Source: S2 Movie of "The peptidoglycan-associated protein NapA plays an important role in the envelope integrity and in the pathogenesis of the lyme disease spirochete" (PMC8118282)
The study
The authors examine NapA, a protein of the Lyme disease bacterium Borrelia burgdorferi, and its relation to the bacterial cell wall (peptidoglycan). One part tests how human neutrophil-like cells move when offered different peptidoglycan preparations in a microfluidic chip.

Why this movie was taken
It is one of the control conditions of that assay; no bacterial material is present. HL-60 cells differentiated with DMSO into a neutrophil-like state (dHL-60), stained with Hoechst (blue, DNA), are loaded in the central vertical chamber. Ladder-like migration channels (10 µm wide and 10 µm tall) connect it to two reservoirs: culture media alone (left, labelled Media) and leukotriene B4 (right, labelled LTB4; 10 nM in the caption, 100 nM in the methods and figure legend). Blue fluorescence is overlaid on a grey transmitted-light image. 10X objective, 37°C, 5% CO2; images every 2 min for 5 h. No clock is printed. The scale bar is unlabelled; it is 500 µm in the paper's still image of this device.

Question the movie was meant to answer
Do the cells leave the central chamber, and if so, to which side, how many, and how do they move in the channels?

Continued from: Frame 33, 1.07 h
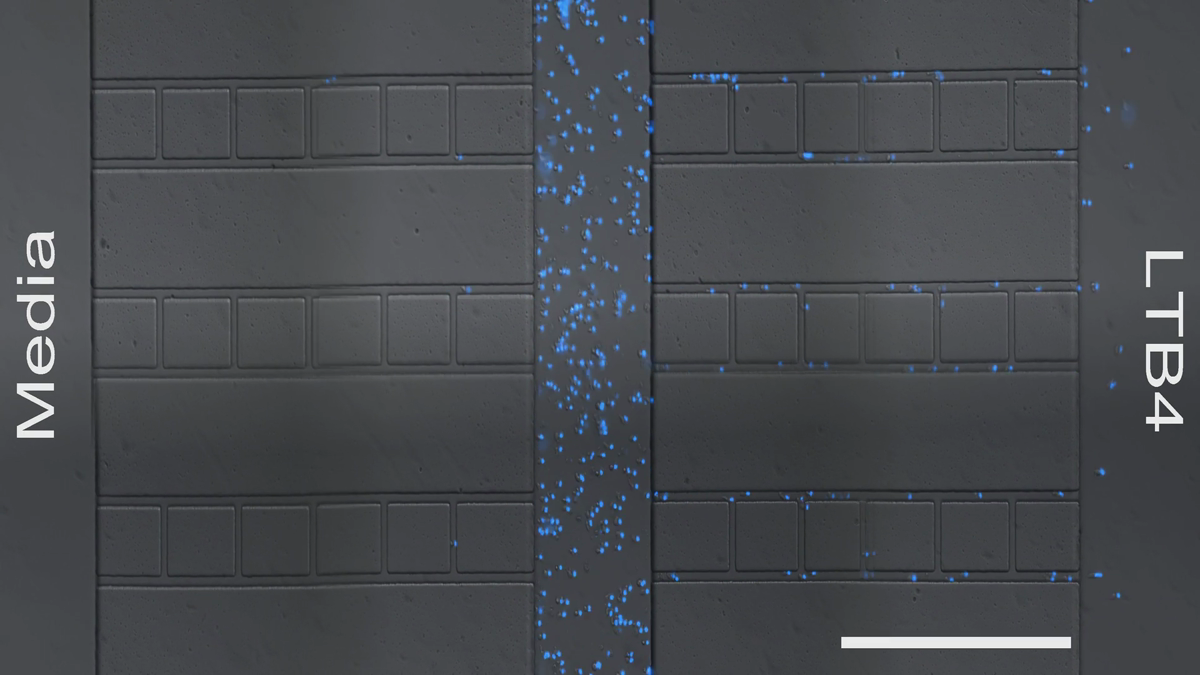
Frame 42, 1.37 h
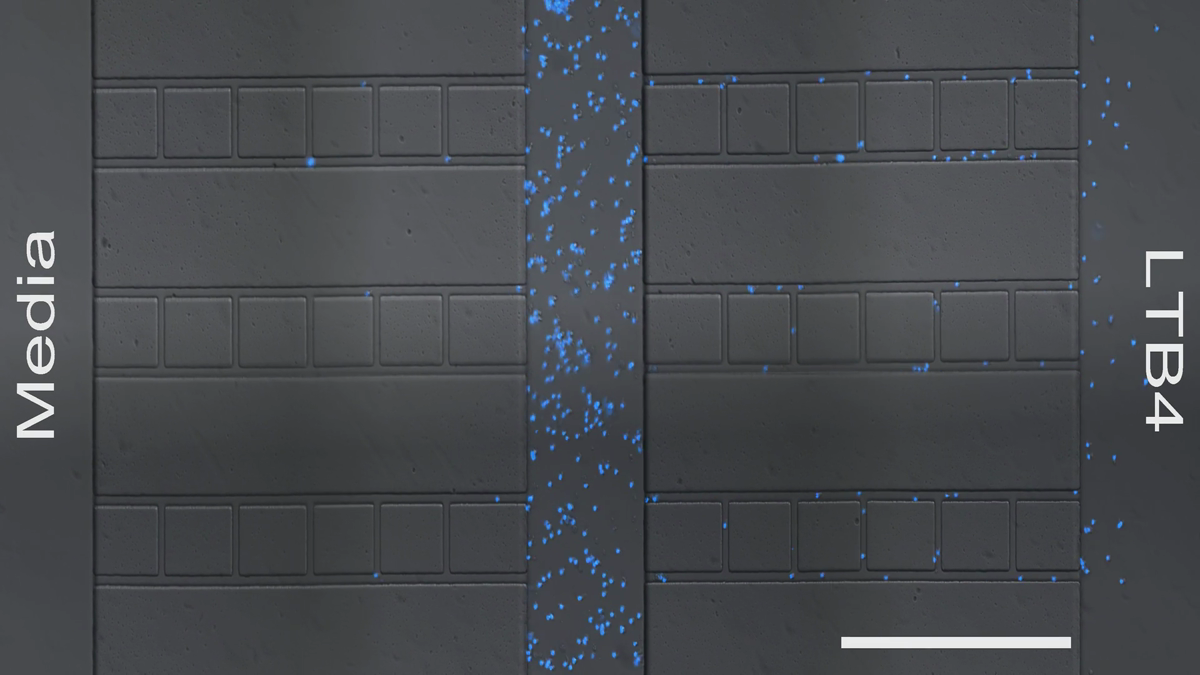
The dHL-60 cells keep arriving in the LTB4 reservoir, where nuclei have roughly doubled from about 15 to 30, but recruitment into the channels is already slackening: occupancy falls from 65–70 to about 55, so new entries no longer replace those leaving. Emerged cells mostly stay within about 130 µm of the exits and spread along the wall, as expected if guidance fades there.

The tight file in the top ladder has broken up. Several cells turn down the first rung to the opposite rail, so shared guidance did not enforce one route. The large, bright nuclear signal slows to about 4 µm/min, and a middle-ladder cell stays parked mid-rung, where it probably senses little gradient.

I underestimated media-side motility again: another large, bright nuclear signal enters and runs steadily outward to about 470 µm at 31–35 µm/min, matching LTB4-side leaders. The cell stalled in a rung leaves it and resumes outward, while the former leader peaks near 500 µm and then backs up by roughly 140 µm. Confinement may therefore sustain polarity without an LTB4 source ahead, although not in every cell; LTB4 seems chiefly to bias how many cells migrate and where, rather than setting top speed.

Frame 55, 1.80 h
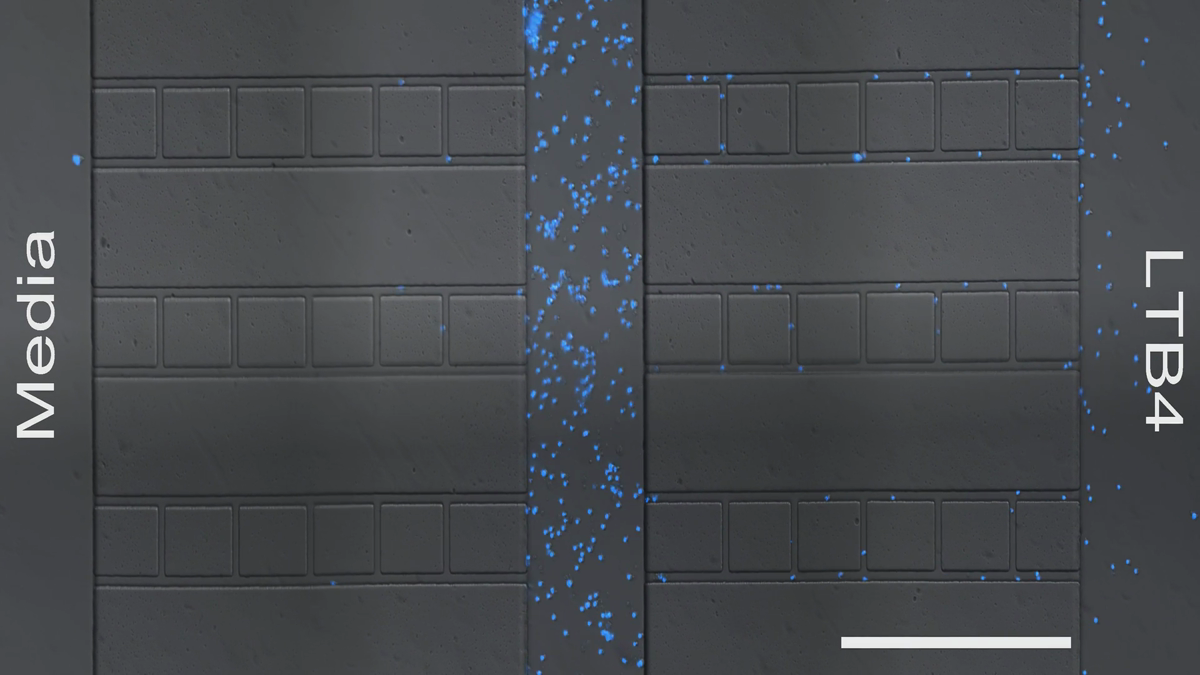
A dHL-60 cell has now crossed the media-side channels and emerged into that reservoir, showing that a complete traverse does not require an LTB4 source ahead. The large, bright nuclear signal switches rails twice through rungs, yet resumes outward each time. Counting these detours, it averages roughly 30 µm/min, so its polarity survives turns without local guidance, probably through stable front-rear actomyosin organisation. It remains exceptional: one neighbour stays parked, others back toward the chamber, and one creeps outward at about 3–4 µm/min.

LTB4 still dominates destination: nuclei in its reservoir rise from about 30 to 40, one roughly 250 µm beyond the wall. Channel occupancy slips again, to about 45–50, so entry still fails to replace exits. Stalls persist: the large nuclear signal in the top ladder makes only about 40 µm, and three middle-ladder cells bunch together. In a middle-ladder rung, a cell enters from the lower rail and runs up against the parked occupant; the leading cell is displaced toward the far end and comes back, and one of the pair then leaves by the lower rail and heads outward. Contact can therefore go with a reversal of polarity, though which cell leaves cannot be told. In the chamber, a dense clump grows near the media-side wall; aggregation and drift into view remain possible.

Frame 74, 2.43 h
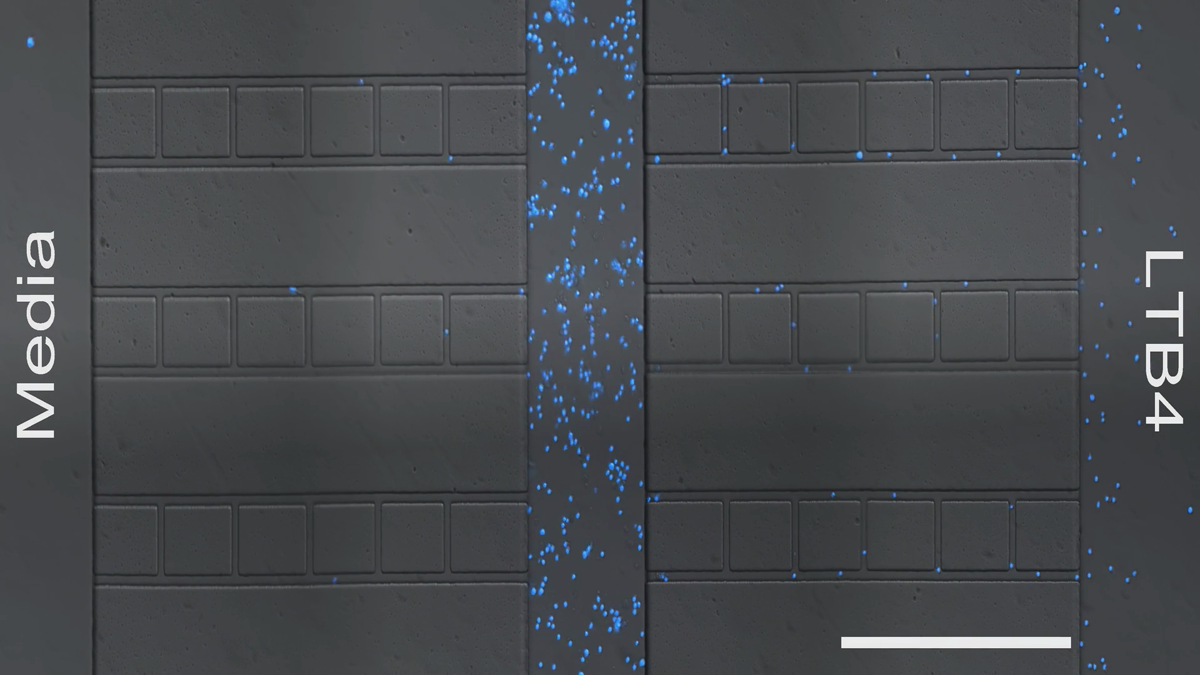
Recruitment of dHL-60 cells toward LTB4 is running out, and many cells left in those channels have stopped migrating. Occupancy falls from about 45–50 to 40 as the reservoir count rises from about 40 to 50. The stop is staggered rather than sudden. Earlier in these 38 min, late cells in all three ladders still advance, some by 100 µm or more, and several exit; only about half the channel nuclei end within 10 µm of a position occupied at the start. Over the last 14 min about three-quarters hold still. The large nuclear signal in the top ladder is static, and several cells now line that ladder's first rung. A flattening gradient, BLT1 desensitisation, lost polarity or declining health could explain the arrest.

Yet motility is not lost everywhere. On the media side, a cell runs outward at about 19–24 µm/min to roughly 500 µm, while another enters and returns. The cell that emerged there turns repeatedly, averaging about 12 µm/min along its path, consistent with unguided wandering after confinement ends.

The chamber clump leaves the media-side wall and the surrounding cells redistribute, so drift now looks a likelier contributor.

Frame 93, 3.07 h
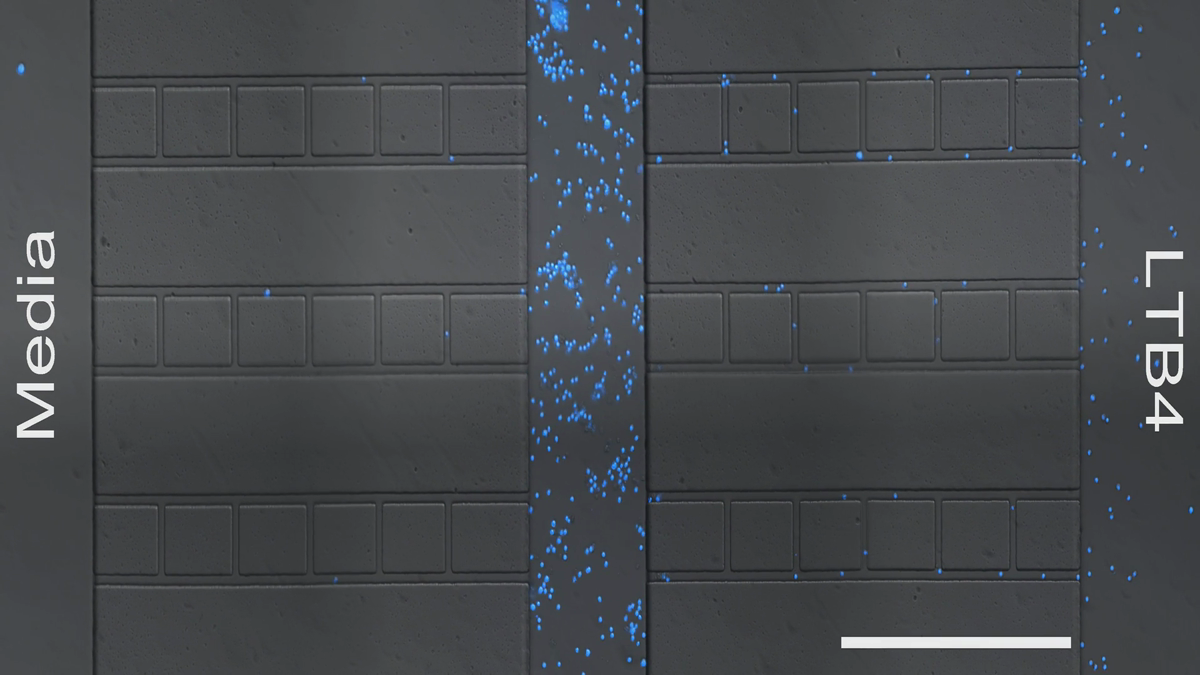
The dHL-60 cells have largely stopped migrating on both sides, so the arrest is not confined to the path toward LTB4. Channel occupancy there holds near 40 and the reservoir near 50, with most channel nuclei within a few micrometres of where they sat 38 min earlier. On the media side, the runner covers only about 70 µm more, then halts roughly 570 µm in. The cell in the media reservoir also stops after a short move.

That shared loss weakens BLT1 desensitisation or a fading gradient as the sole cause. Lost polarity, firm adhesion or declining health fit better, and the best migrators may simply have left; Hoechst does not report viability. A few exceptions persist: in the top ladder, one cell climbs the second rung by about 100 µm, backs up and stalls midway.

In the chamber, a clump moves about 120 µm past stationary nuclei, so drift cannot be carrying every cell; some are probably adherent.

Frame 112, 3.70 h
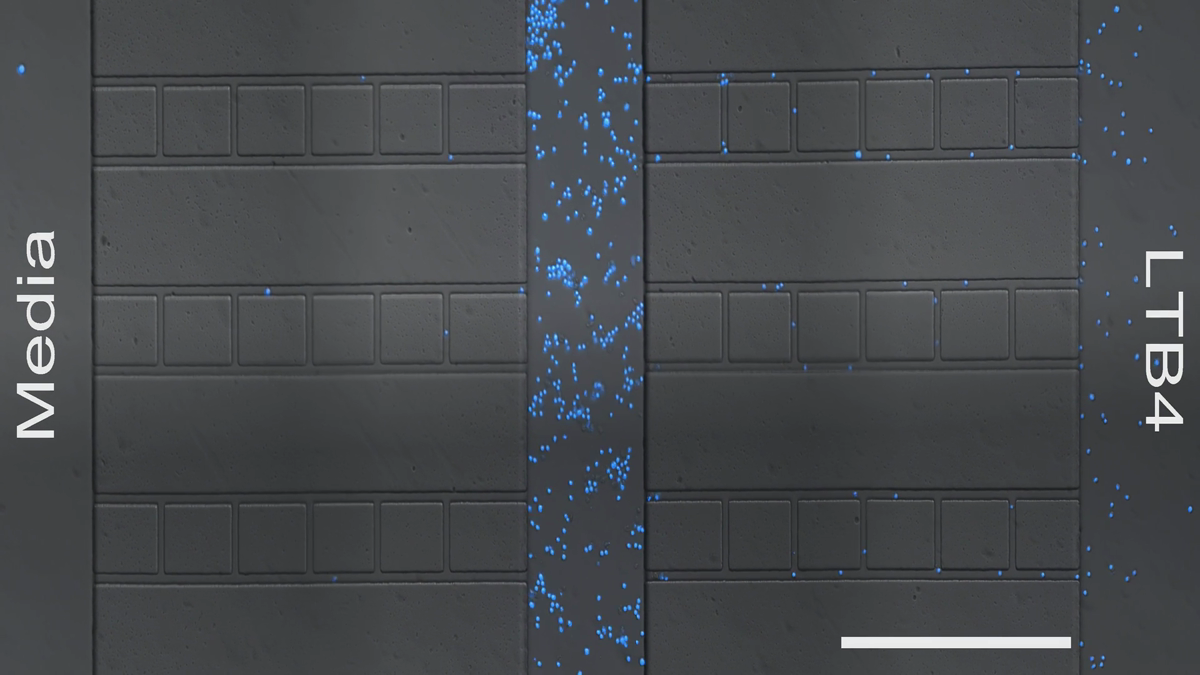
The dHL-60 population has settled into near-complete arrest, and recruitment toward LTB4 has effectively ended. Across 38 min almost every channel nucleus, on both sides, stays within a few micrometres of its earlier position, including the cells held in rungs, the stopped media-side runner and the cell in the media reservoir. One lower-ladder cell advances only about 20 µm toward LTB4. Channel occupancy near 40 and about 50 nuclei in the reservoir are unchanged, though a few emerged cells there still shift locally.

Arrest on both sides again points beyond gradient loss alone, probably to lost polarity, strong adhesion or failing health, which Hoechst cannot separate. Cells remain plentiful in the chamber, so supply is not limiting.

There, the mid-chamber clump holds its place while neighbours rearrange, supporting adhesion of some cells. The upper clump spreads along the media-side wall into distinct nuclei; settling into focus, drift or residual crawling could explain that, but no sustained entry follows.

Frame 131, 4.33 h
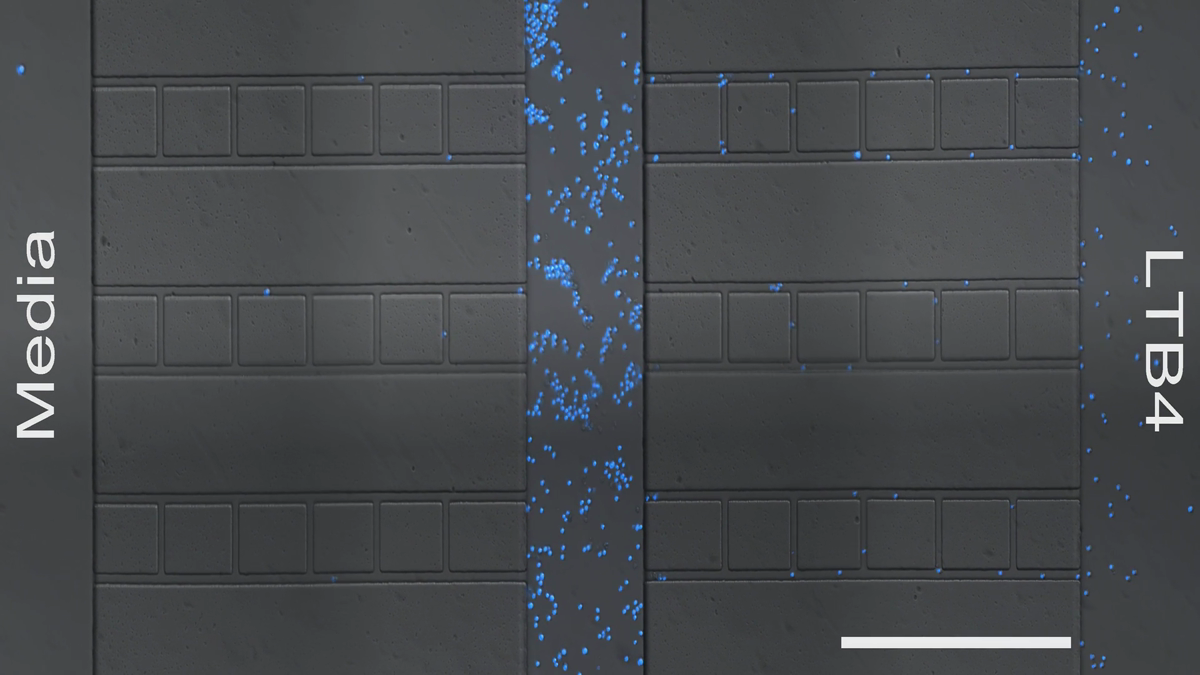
The dHL-60 migratory response has not restarted: almost every nucleus in the channels stays within a few micrometres of its place on both sides, and the reservoir count toward LTB4 remains near 50. Two small exceptions do not amount to recruitment. In the middle ladder, a trailing cell closes about 20 µm on its neighbours to form a tight trio. At the top-ladder entrance toward LTB4, a cell that sat at the mouth edges about 10–15 µm inward, far slower than the early migrants; weak crawling or a nudge from fluid or crowded neighbours could do this. The pairs of cells parked just inside the lower-ladder entrances stay where they were.

Within the chamber, a group of roughly ten cells gathers along the media-side wall and shifts about 75 µm down the chamber at about 4 µm/min, while loose neighbours rearrange. The mid-chamber clump holds, with a short string of cells extending from it. Collective displacement along the wall with no sustained channel entry suggests weakly attached cells being carried by slow flow past adherent ones, although crawling remains possible. Clumping could reflect cell-cell adhesion or declining health, which Hoechst cannot distinguish.

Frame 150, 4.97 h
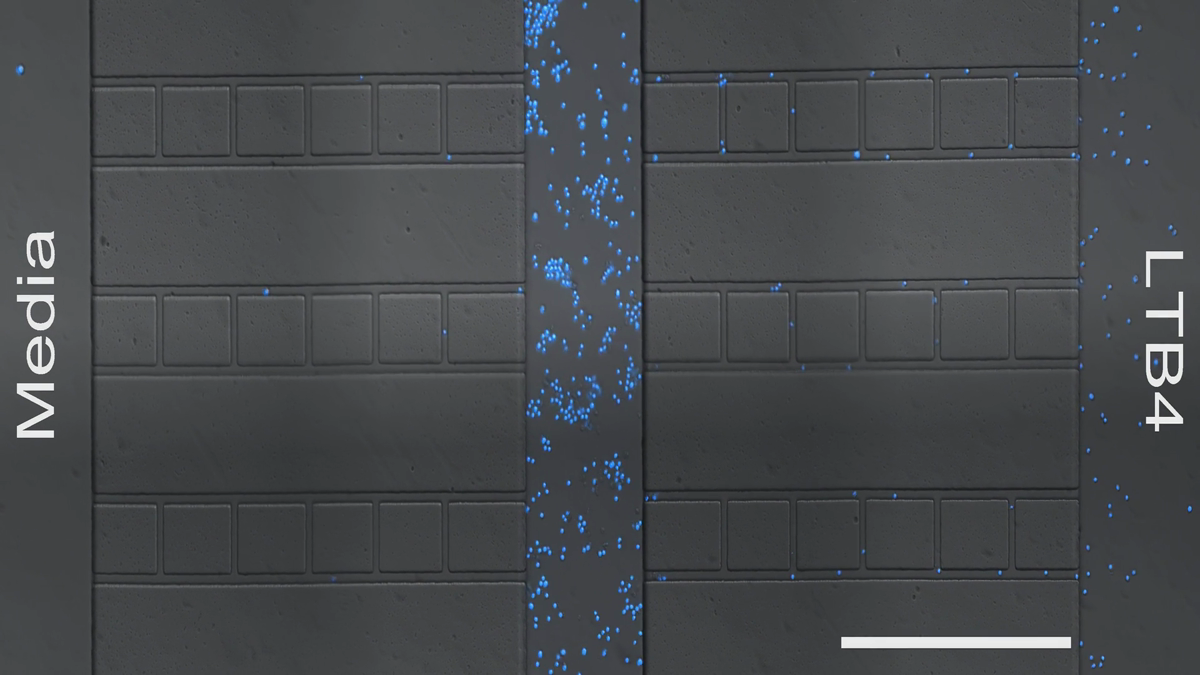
The dHL-60 response ends in sustained arrest. Nuclei in the channels and in both reservoirs stay essentially in place over these 38 min. The one visible entry is feeble: the cell at the top-ladder mouth toward LTB4 edges roughly 15 µm farther in, to about 35 µm, then stops. The middle-ladder trio and the cells held in rungs neither advance nor retreat, so this is not a brief pause in polarity.

In the chamber, loose cells on the LTB4 side of the upper-middle region shift down the chamber and gather more tightly, while bright nuclei nearby and the mid-chamber clump hold position. This again suggests slow flow carrying weakly attached cells past adherent ones, although residual crawling is possible. The group along the media-side wall now stretches along it rather than travelling on.

Overall, about 50 nuclei lie in the LTB4 reservoir against one on the media side: attraction strongly biased destination, but recruitment was early and limited. The cause of arrest remains unresolved, because Hoechst reports neither polarity, adhesion nor viability.

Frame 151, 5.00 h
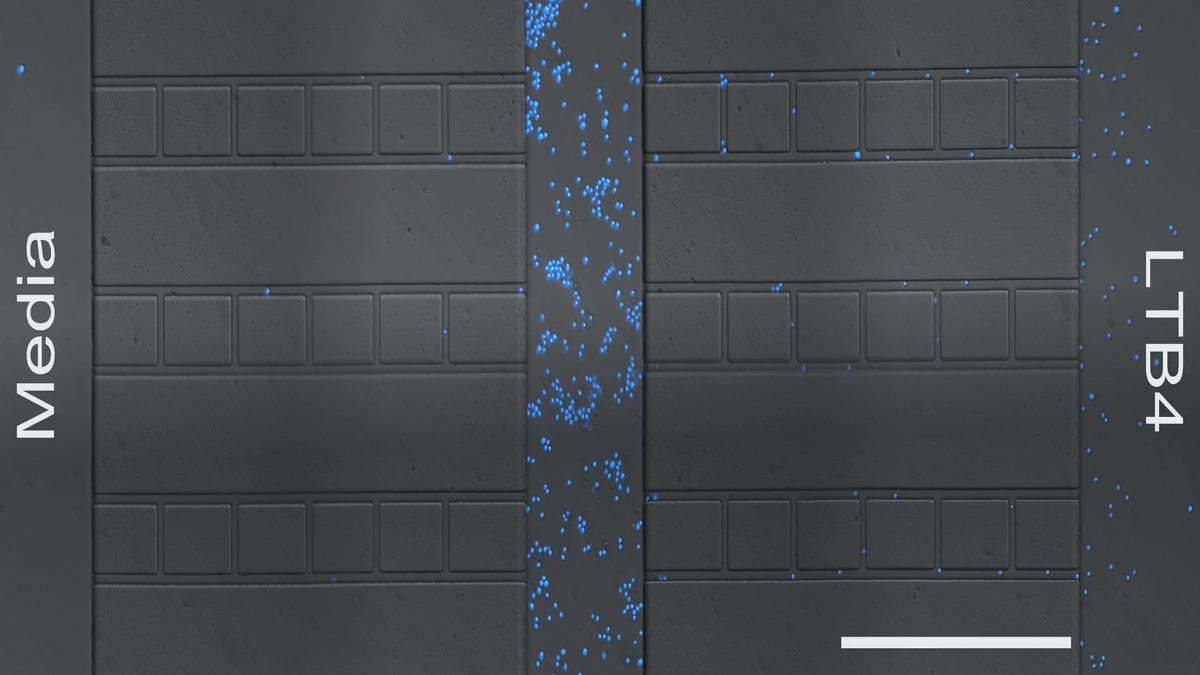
The dHL-60 cells remain arrested as the recording ends. Over these final 2 min, nuclei in the channels, in the rungs and in both reservoirs keep their places relative to the device walls. No cell enters or leaves a channel, even though many remain in the chamber. At the speeds seen early on, a migrating cell would have covered about 50 µm in this time, so directed crawling would have been easy to see.

The mid-chamber clump and the string of cells trailing from it hold position. In the loose group on the LTB4 side of the chamber, at most a few cells shift by one or two nuclear diameters while close neighbours stay put. Such small, uneven movement fits weakly attached cells being nudged by fluid, or residual crawling. This short interval cannot separate the two, and it adds nothing to decide between lost polarity, firm adhesion and failing health as the cause of arrest.

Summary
The dHL-60 cells act as neutrophil stand-ins. From other work, LTB4 signals through BLT1, a Gi-coupled receptor (PMC8894450), to bias actin assembly toward the source while myosin contracts the rear. Here, cells began crawling out of the chamber within minutes, mostly toward LTB4: channel occupancy there rose from about six at 0 h to 40 at 0.40 h and 65–70 at 0.90–1.07 h. Leaders held 25–32 µm/min along the rails, while others stalled, queued or detoured through rungs. The first emerged by 0.77 h. Beyond the exits they spread without a shared heading, as expected if guidance fades; about 15 nuclei lay in that reservoir at 1.07 h and 50 by 2.43 h. Entry stopped keeping up with exit after about 1.1 h. On the media side, cells mostly explored and turned back, although one crossed by 1.80 h. Movement died away gradually: most nuclei toward LTB4 were still moving at 1.4 h, about a quarter at 2.4 h and almost none at 3.1 h, on both sides. It did not recover by 5.00 h, although many cells remained in the chamber.

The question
Yes: a minority of the cells leave, roughly a quarter of the nuclei in view, predominantly toward LTB4. By the end, 50 or slightly more nuclei lie in the LTB4 reservoir and about 40 in its channels, against one in the media reservoir and about six in or at its channels. Cells toward LTB4 move mostly outward in files, with pauses and rung crossings; media-side cells often reverse. The movie answers side and movement clearly (0.40, 1.07 and 3.07 h) and number only partly, because overlap, focus and cells leaving view make counts approximate. The paper's media-only movie supports the bias: at about 1.1 h it has similar small numbers in the channels on its two sides (about 12 and 14), where this movie has about 5 and 65. A gradient that cannot be seen in one device still does not separate chemotaxis from LTB4-stimulated motility as rigorously as a uniform-LTB4 control would.

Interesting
1. *Arrest shared with the controls.* Cells on both sides stop at about 2.4–3 h, and the fMLP and media-only movies also slow progressively over similar hours. Observation: confident; cause: unknown, but LTB4 desensitisation or a fading LTB4 gradient cannot be the general explanation. Ageing of the cells in the chip, firm adhesion or light damage could each explain it; from other work, Hoechst at tens of nanomolar already inhibits proliferation of some cells, and its near-UV excitation is a known concern (PMC11468280). Vary exposure and dye, add viability and F-actin reporters, then offer fresh LTB4.

2. *Fast migration without a source ahead.* One media-side cell with a large, bright nuclear signal ran at 30–35 µm/min, switched rails twice and emerged. It is not unique: in the media-only movie several cells on each side traverse whole channels, some at about 25 µm/min. Confinement may sustain polarity while LTB4 mainly biases direction and recruitment. Confident of the tracks, moderately sure of the inference. Compare speed and persistence in media-only, uniform-LTB4 and gradient devices, with a membrane label and differentiation markers.

3. *Neighbours and progress.* A slow middle-ladder leader made about 4 µm/min, then its group advanced at about 20 µm/min once followers caught up; in two rungs, cells met and one or more backed away. Contact, pressure in the channel or LTB4 relay could change polarity. Tentative, as events are few. Vary cell density, inhibit LTB4 synthesis or BLT1, and image F-actin during encounters.

